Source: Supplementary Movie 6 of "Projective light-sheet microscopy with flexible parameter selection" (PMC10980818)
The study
The authors develop a light-sheet method that sums a chosen depth range of a sample into one 2D image per camera exposure, and test it on cells, zebrafish and Drosophila.

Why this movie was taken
It compares two ways of imaging a living Drosophila embryo expressing the calcium sensor jGCaMP7s-CAAX under Mef2-Gal4, which drives expression in the mesoderm. The sensor (greyscale) is brighter when calcium rises; the CAAX tag targets it to membranes. The embryo was held under a glued coverslip in oil; no drug treatment is described. Left: "Global shutter", a projection of the whole scanned volume. Right: "PD= 4.2µm", a projection of a layer 4.2 µm deep. Exposure is 50 ms in both; frames are 50 ms apart on the left and 50.5 ms on the right (about 20 Hz). Each panel prints its own clock in seconds. The two camera modes differ, so the panels are probably separate recordings, not simultaneous views; this is not stated. Scale bars 50 µm.

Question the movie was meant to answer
What can be seen of the calcium sensor signal over time, and of any changes in the embryo, in each of the two imaging modes?

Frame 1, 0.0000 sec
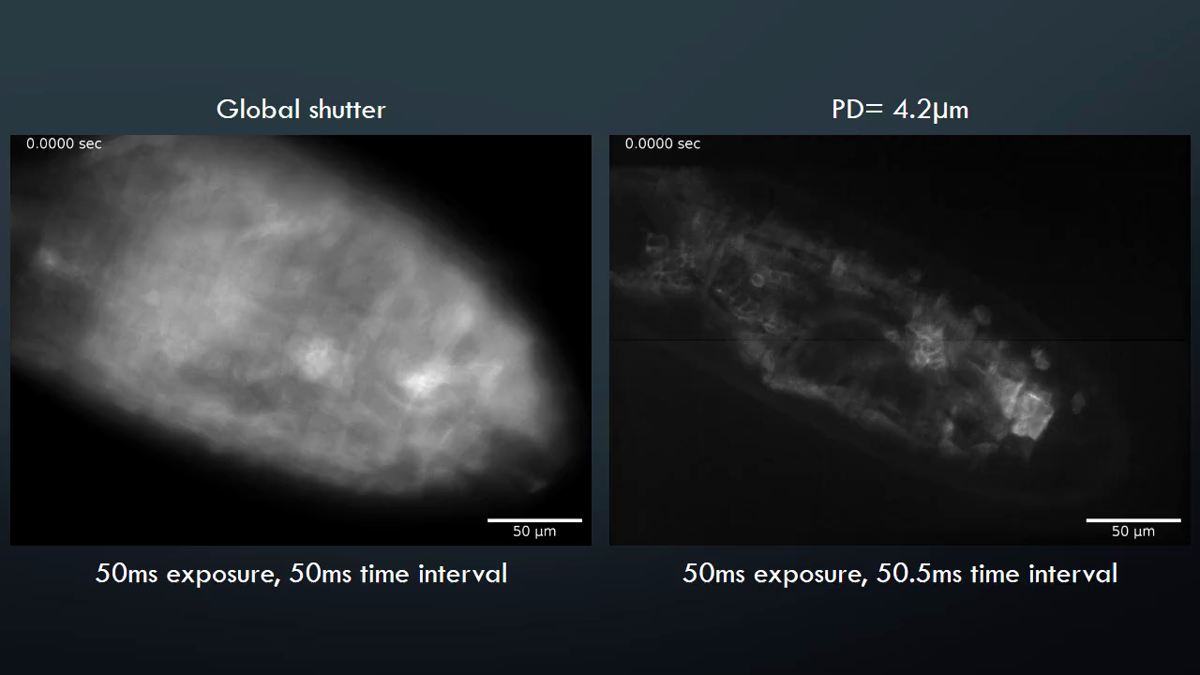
The mesoderm of this Drosophila embryo makes the jGCaMP7s-CAAX sensor under Mef2-Gal4, so the signal should come mainly from cells that form, or have formed, body-wall, gut and heart muscle. In working fly muscle, depolarisation opens voltage-gated calcium channels and triggers release from the sarcoplasmic reticulum; calcium then drives contraction until pumps clear it. Less mature or non-contractile cells can also raise calcium, through store release or entry across the membrane. Sampling at about 20 Hz can show whether such rises occur, whether they spread between cells, and whether the tissue moves with them.

At this moment the sensor is unevenly bright. In the 4.2 µm layer, it outlines individual cells, as the membrane tag predicts: a compact cluster of small polygonal cells lies mid-body, a brighter group sits near the tapered end, and thinner bands follow the flanks around a dark interior that is probably gut or yolk. The full-volume projection adds mesoderm from all depths, hiding most cell borders, but has two bright patches in similar places, so both panels probably show the same embryo.

One frame cannot separate high calcium from strong sensor expression. Embryonic stage and muscle identity also remain uncertain.

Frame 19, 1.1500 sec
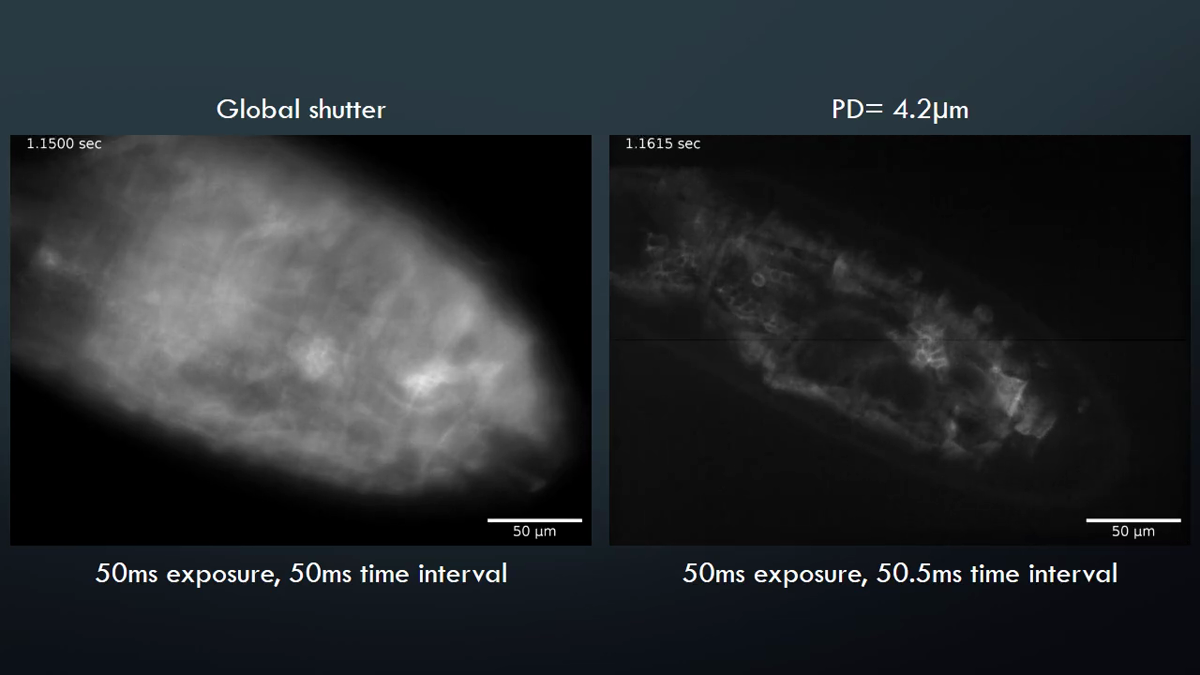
A sharp-edged, box-like muscle near the tapered end is probably relaxing from an activation that began before the recording. In the 4.2 µm layer, its signal falls by about half within 1.15 s, while its corners stay almost in place and its outer end moves out by 2-3 µm. Dimming together with slight lengthening fits pumps clearing calcium and the myofilaments letting go; tissue sliding through the layer would be expected to change the outline more. The adjoining cells toward mid-body lose only about a fifth, so they become the brighter part. The mid-body cluster and the flank lose at most about 5%, so neither bleaching nor a drift of the whole embryo explains the fall.

A small isolated cell beside the box holds its brightness for about 0.8 s and then vanishes within a quarter-second, which is more likely movement out of the layer than calcium clearance. A wedge of tissue along one flank becomes clearer.

The full-volume projection shows no flash or spreading wave. Both bright patches and the tissue around them fade together by 6-8%, as bleaching would produce. If the panels are separate recordings, it may simply have caught a quieter second.

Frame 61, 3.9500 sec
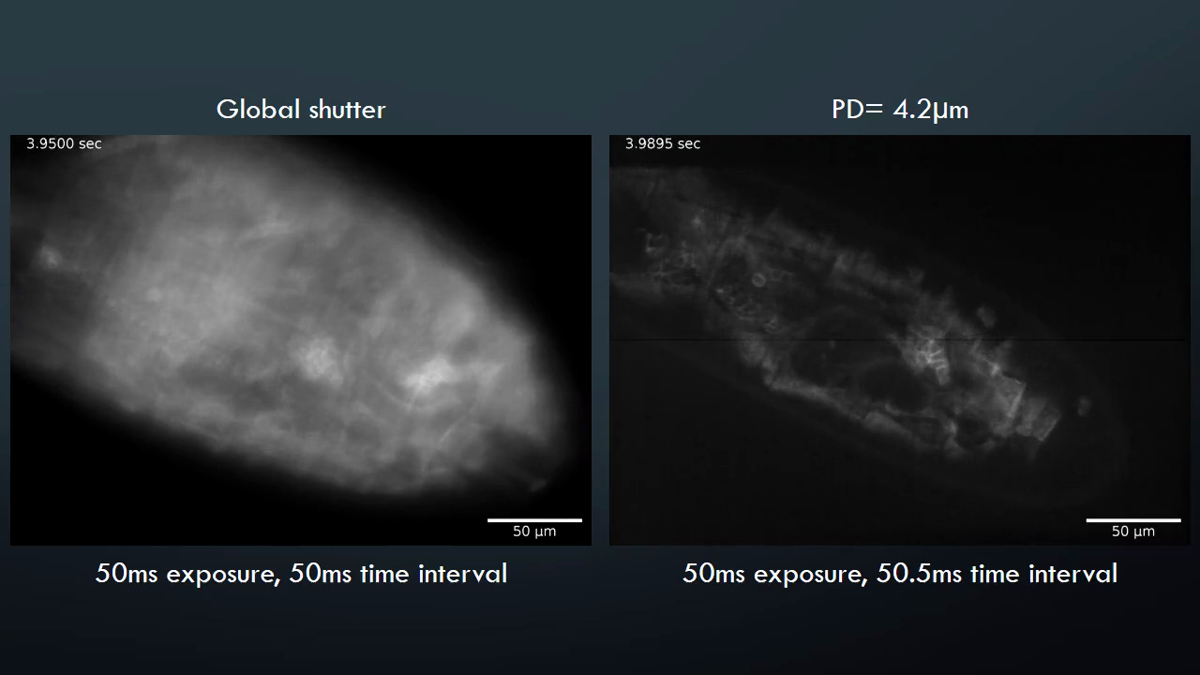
The box-like muscle near the tapered end has finished relaxing, and the mesoderm around it stays quiet apart from small local changes; no tissue-wide calcium wave appears. In the 4.2 µm layer, the box keeps its squared outline and holds a low, nearly steady signal over these roughly three seconds, as expected once most of its calcium has been cleared. The adjoining cells toward mid-body go on dimming slowly.

The isolated cell on the flank beside the box, which had vanished at about 1.1 s, is bright again by 2.6 s and gone by about 3.4 s. That timing fits a brief calcium rise, but its complete, abrupt disappearances fit better with a cell passing in and out of the layer. The flank wedge gives way to a serrated band, which points to some tissue shifting in depth.

In the full-volume projection, the patch near the tapered end and the mid-body patch each fade by about 7%, close to the loss in the surrounding tissue. Depth shifts matter little there, and such an even fall is better explained by bleaching than by calcium leaving particular cells.

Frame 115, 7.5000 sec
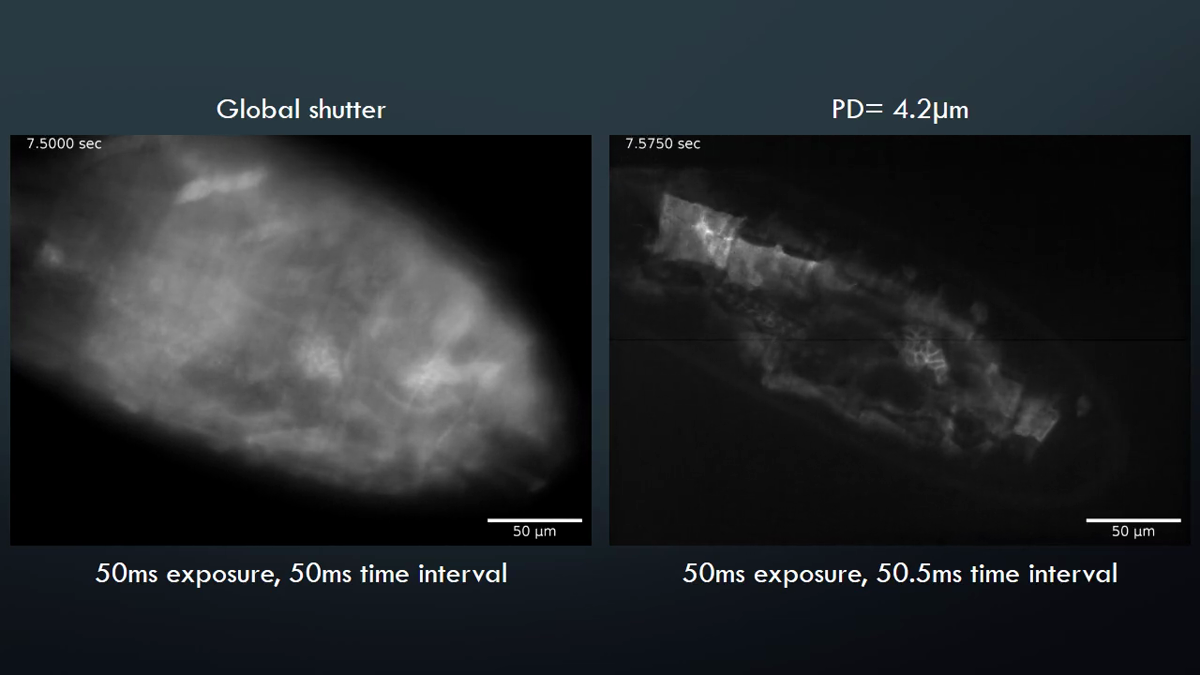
Body-wall muscle on one flank now fires and contracts, one block after another. In the 4.2 µm layer, a striped block with sharp ends lights up between about 4.5 and 5.2 s. It is brightest and shortest at about 5.7-6.3 s, roughly 15% shorter but thicker by a similar amount, so its area hardly changes; it then dims and lengthens by 6.9 s. A constant area with a changed shape is what a contracting muscle should show, so a calcium transient driving contraction is more likely than a shift in depth.

By 7.6 s the next block, farther from the tapered end, is bright, especially near their shared boundary, while the first stays dimmer and extended. This could be a partial segmental wave or two separate bursts. In other work, late embryos first make brief muscle-driven twitches, then uncoordinated nerve-driven bursts, then partial waves (PMC3631234); two blocks cannot tell these apart.

The full-volume projection shows other muscles: a lengthwise one on the opposite flank brightens from about 5.4 s, peaks near 6.2 s and fades by 8 s, and an elongated muscle on the near flank brightens from about 6.9 s. Neither matches the flash at 5.2 s, supporting separate recordings.

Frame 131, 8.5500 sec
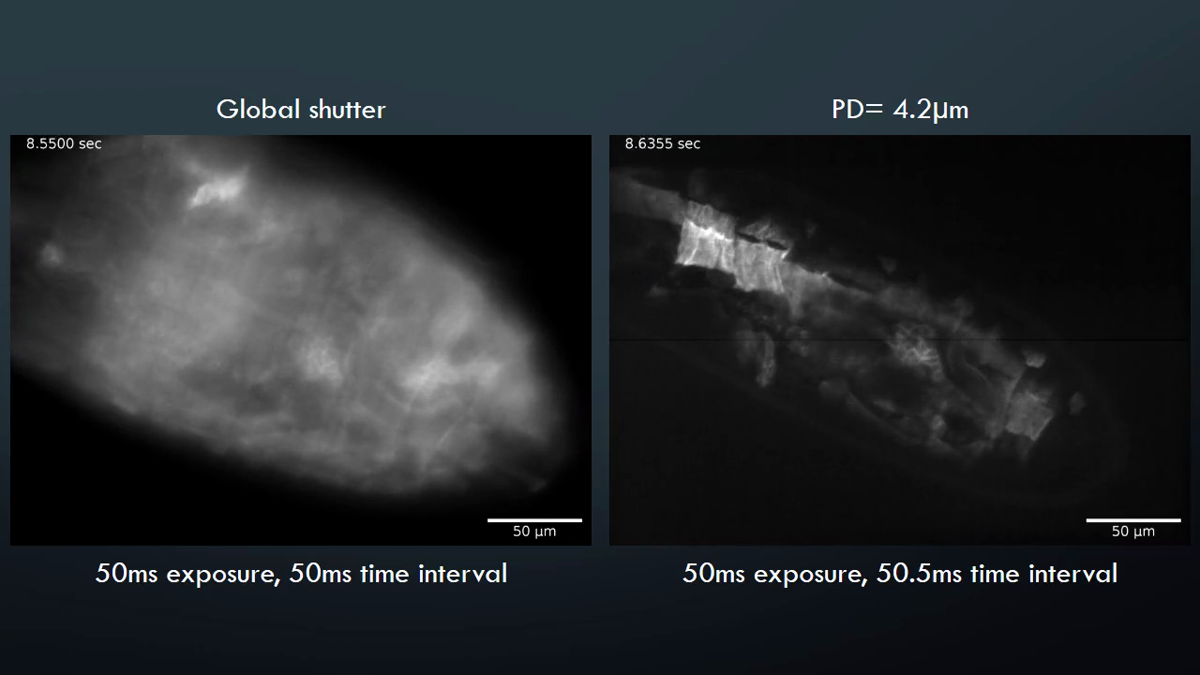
Two neighbouring body-wall muscle blocks now contract together, drawing in towards their shared boundary. In the 4.2 µm layer, the block nearer the tapered end brightens again from about 8.0 s and shortens markedly by 8.6 s, while the farther block, already bright, shortens by roughly a quarter. Their outer ends move inward as tissue beyond the farther block enters view, probably pulled along. Sharpening cross-stripes may be membrane gathered into folds, so part of the brightening could come from compression as well as calcium.

The nearer block's second activation weakens the earlier idea of a simple one-way segmental wave; overlapping, repeated bursts fit better, although their control by muscle or nerve remains unknown. The opposite flank's band largely disappears, probably displaced out of the layer.

In the full-volume projection, the elongated flank muscle also shortens by about a third, thickens and brightens. Depth shifts cannot easily explain this, making active contraction with raised calcium likely.

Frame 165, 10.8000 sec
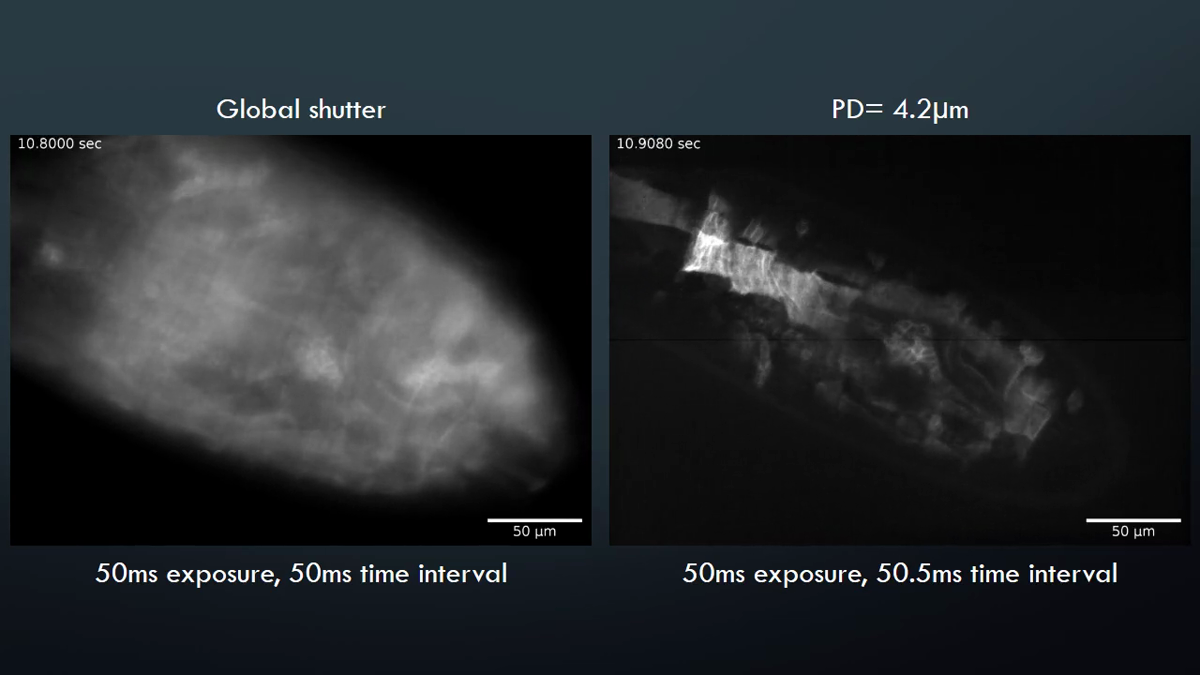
The active body-wall muscles now hold their contraction instead of relaxing at once, and a third block joins the row. In the 4.2 µm layer, the two earlier blocks stay bright, short and cross-striped for over two seconds; the farther one remains brightest and ends slightly shorter. Calcium probably stays raised through repeated activation, keeping the myofilaments engaged.

A third block, next in line toward the tapered end, becomes distinct from about 9.0 to 9.3 s and stays moderately bright. It does not clearly shorten, so neighbours may have pulled it into the layer. If it is activated, recruitment now runs opposite to the earlier step, further weakening the one-way wave.

In the full-volume projection, the elongated flank muscle dims and re-extends, mostly between 9.2 and 10.0 s, as expected when pumps clear calcium and contraction ends. This faster decay suggests that slow sensor kinetics alone do not explain the sustained signal in the other recording. The mid-body cluster stays in place, so activity remains local.

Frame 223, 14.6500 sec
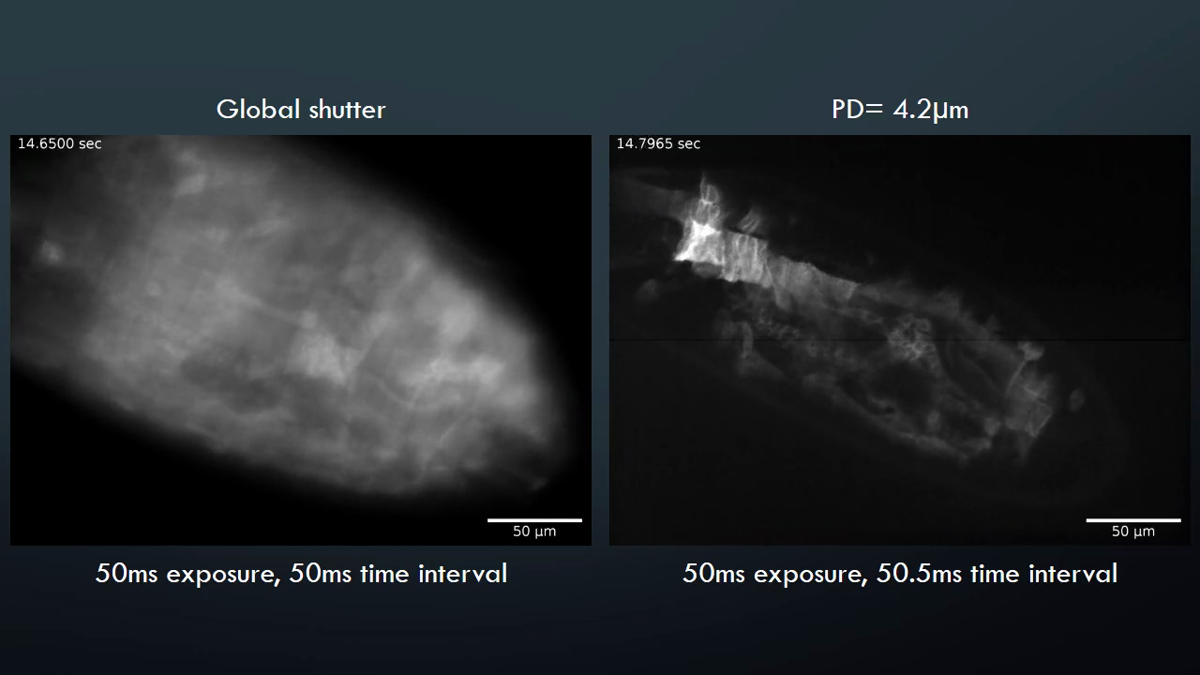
The row of body-wall blocks eases and then contracts again, and muscle also fires in the other recording. In the 4.2 µm layer, the farthest and middle blocks are brightest at about 11.5 s, dim together by roughly a third to 13.0 s, and rebrighten by 13.4-13.9 s. The third block fades and returns with them. A second calcium rise before the first had cleared would explain this, and three blocks changing in step suggests a shared drive, although the row also shifts and the layer may cut it differently.

By 14.8 s the blocks diverge. The farthest remains bright, short and cross-striped, about seven seconds after it first lit up; the middle one stays short but is dimming; the third, whose far end appeared sharply at 13.6 s, is long and dim. It may be relaxing or being stretched by the shortened blocks.

In the full-volume projection, a muscle near the tapered end brightens from about 12 s to 14 s while the body margin beside it is drawn in by 3-4 µm, so it probably contracts. A squared block around the mid-body patch then begins to light up at about 14.5 s, keeping its outline.

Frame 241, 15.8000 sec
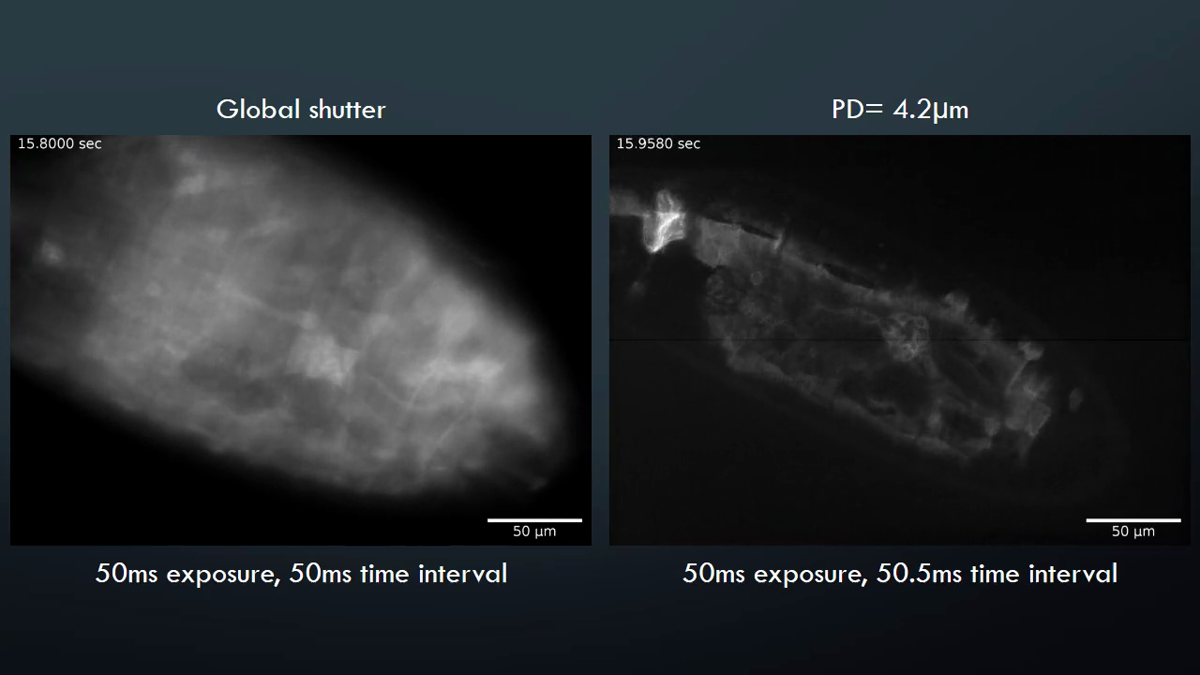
The middle body-wall muscle block now relaxes while the farthest block stays active. In the 4.2 µm layer, the middle block dims, loses its cross-stripes and lengthens by well over half, slowly until about 15.2 s and then faster up to 16.0 s. Falling calcium has probably released its myofilaments. Its stripes disappear as it extends, which supports the earlier idea that they were membrane folds formed by shortening, and spreading of that membrane may add to the dimming.

The farthest block stays bright and compact but moves about 20 µm away from the tapered end, while the boundary between the middle and third blocks hardly shifts. It is therefore being carried along, not lengthening. A band beyond it becomes clearer from about 15.4 s. Muscle there may be contracting and stretching the middle block, or stored elastic tension may be recoiling; the band does not brighten enough to decide.

In the full-volume projection, the squared mid-body block peaks at about 15.0 s and has begun to fade by 15.8 s. Its rapid rise and slower decay fit a calcium transient, yet its outline does not shorten, so little contraction is visible.

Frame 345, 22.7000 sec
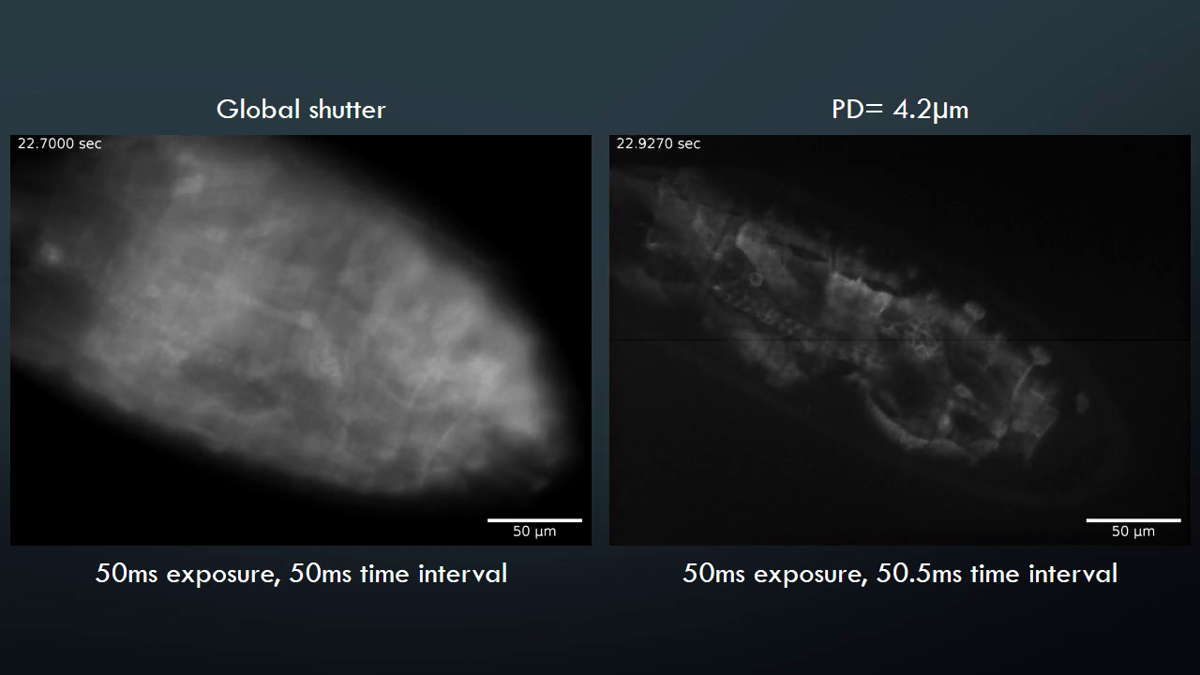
The active body-wall muscle moves along the row: the farthest block gives up its long contraction while the third block, beside the mid-body cluster, fires. In the 4.2 µm layer, the farthest block dims and lengthens by 17.0 s as the third brightens sharply. The third block is dim again by 18.4 s, then bright and compact again at 22.9 s. Two such activations make its earlier recruitment more believable, and show brief, repeated calcium transients instead of a sustained one. The farthest block partly re-shortens at 18.4-19.4 s without regaining its peak brightness, then ends long and dim, so calcium has probably fallen.

At about 19.4 s both flanks pinch inward near the mid-body cluster and largely recover by 21.8 s, probably squeezed by muscles outside the layer, or re-cut by a depth shift.

In the full-volume projection, the squared mid-body block decays to its earlier level by about 18.5 s, completing its calcium transient. A second squared block, farther from the tapered end and nearer one flank, lights up at about 19.3 s, peaks at 19.5 s and fades over the next two seconds, again without shortening. Cells at the extreme tip slowly brighten from about 17 s.

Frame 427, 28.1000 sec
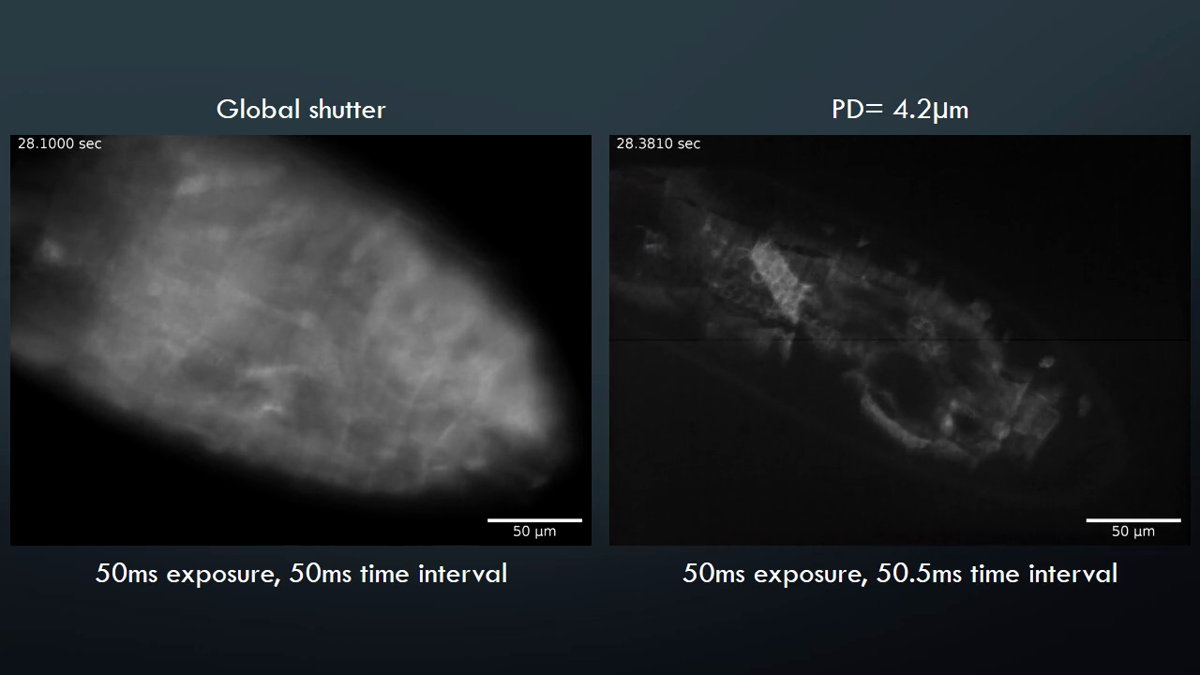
Contraction passes from the third body-wall block to the middle block, the one that fired first in this recording. In the 4.2 µm layer, the middle block starts to brighten at about 22.9 s, half a second after the third, and is clearly lit by 23.8 s while still long. It then shortens by roughly a third and is most compact at about 26.7-27.4 s. Light before shortening fits calcium driving contraction. The third block is still fairly bright at 24.8 s, so the two overlap, then fades into a long, dim band that is probably relaxed and stretched. By 28.4 s the middle block has begun to lengthen but remains bright, so calcium is probably still raised as tension falls. The farthest block stays dim throughout. Traffic both ways along the row favours repeated local bursts over a one-way wave.

At peak shortening the opposite flank's band becomes longer and clearer, then partly reverts, probably pulled through the layer.

In the full-volume projection, cells at the extreme tip reach their brightest at about 24-26 s and then slowly fade, a rise lasting many seconds rather than a twitch. Short fibres on one flank brighten, faintly by 27.2 s and clearly by 28.1 s, probably a new calcium rise in another muscle group.

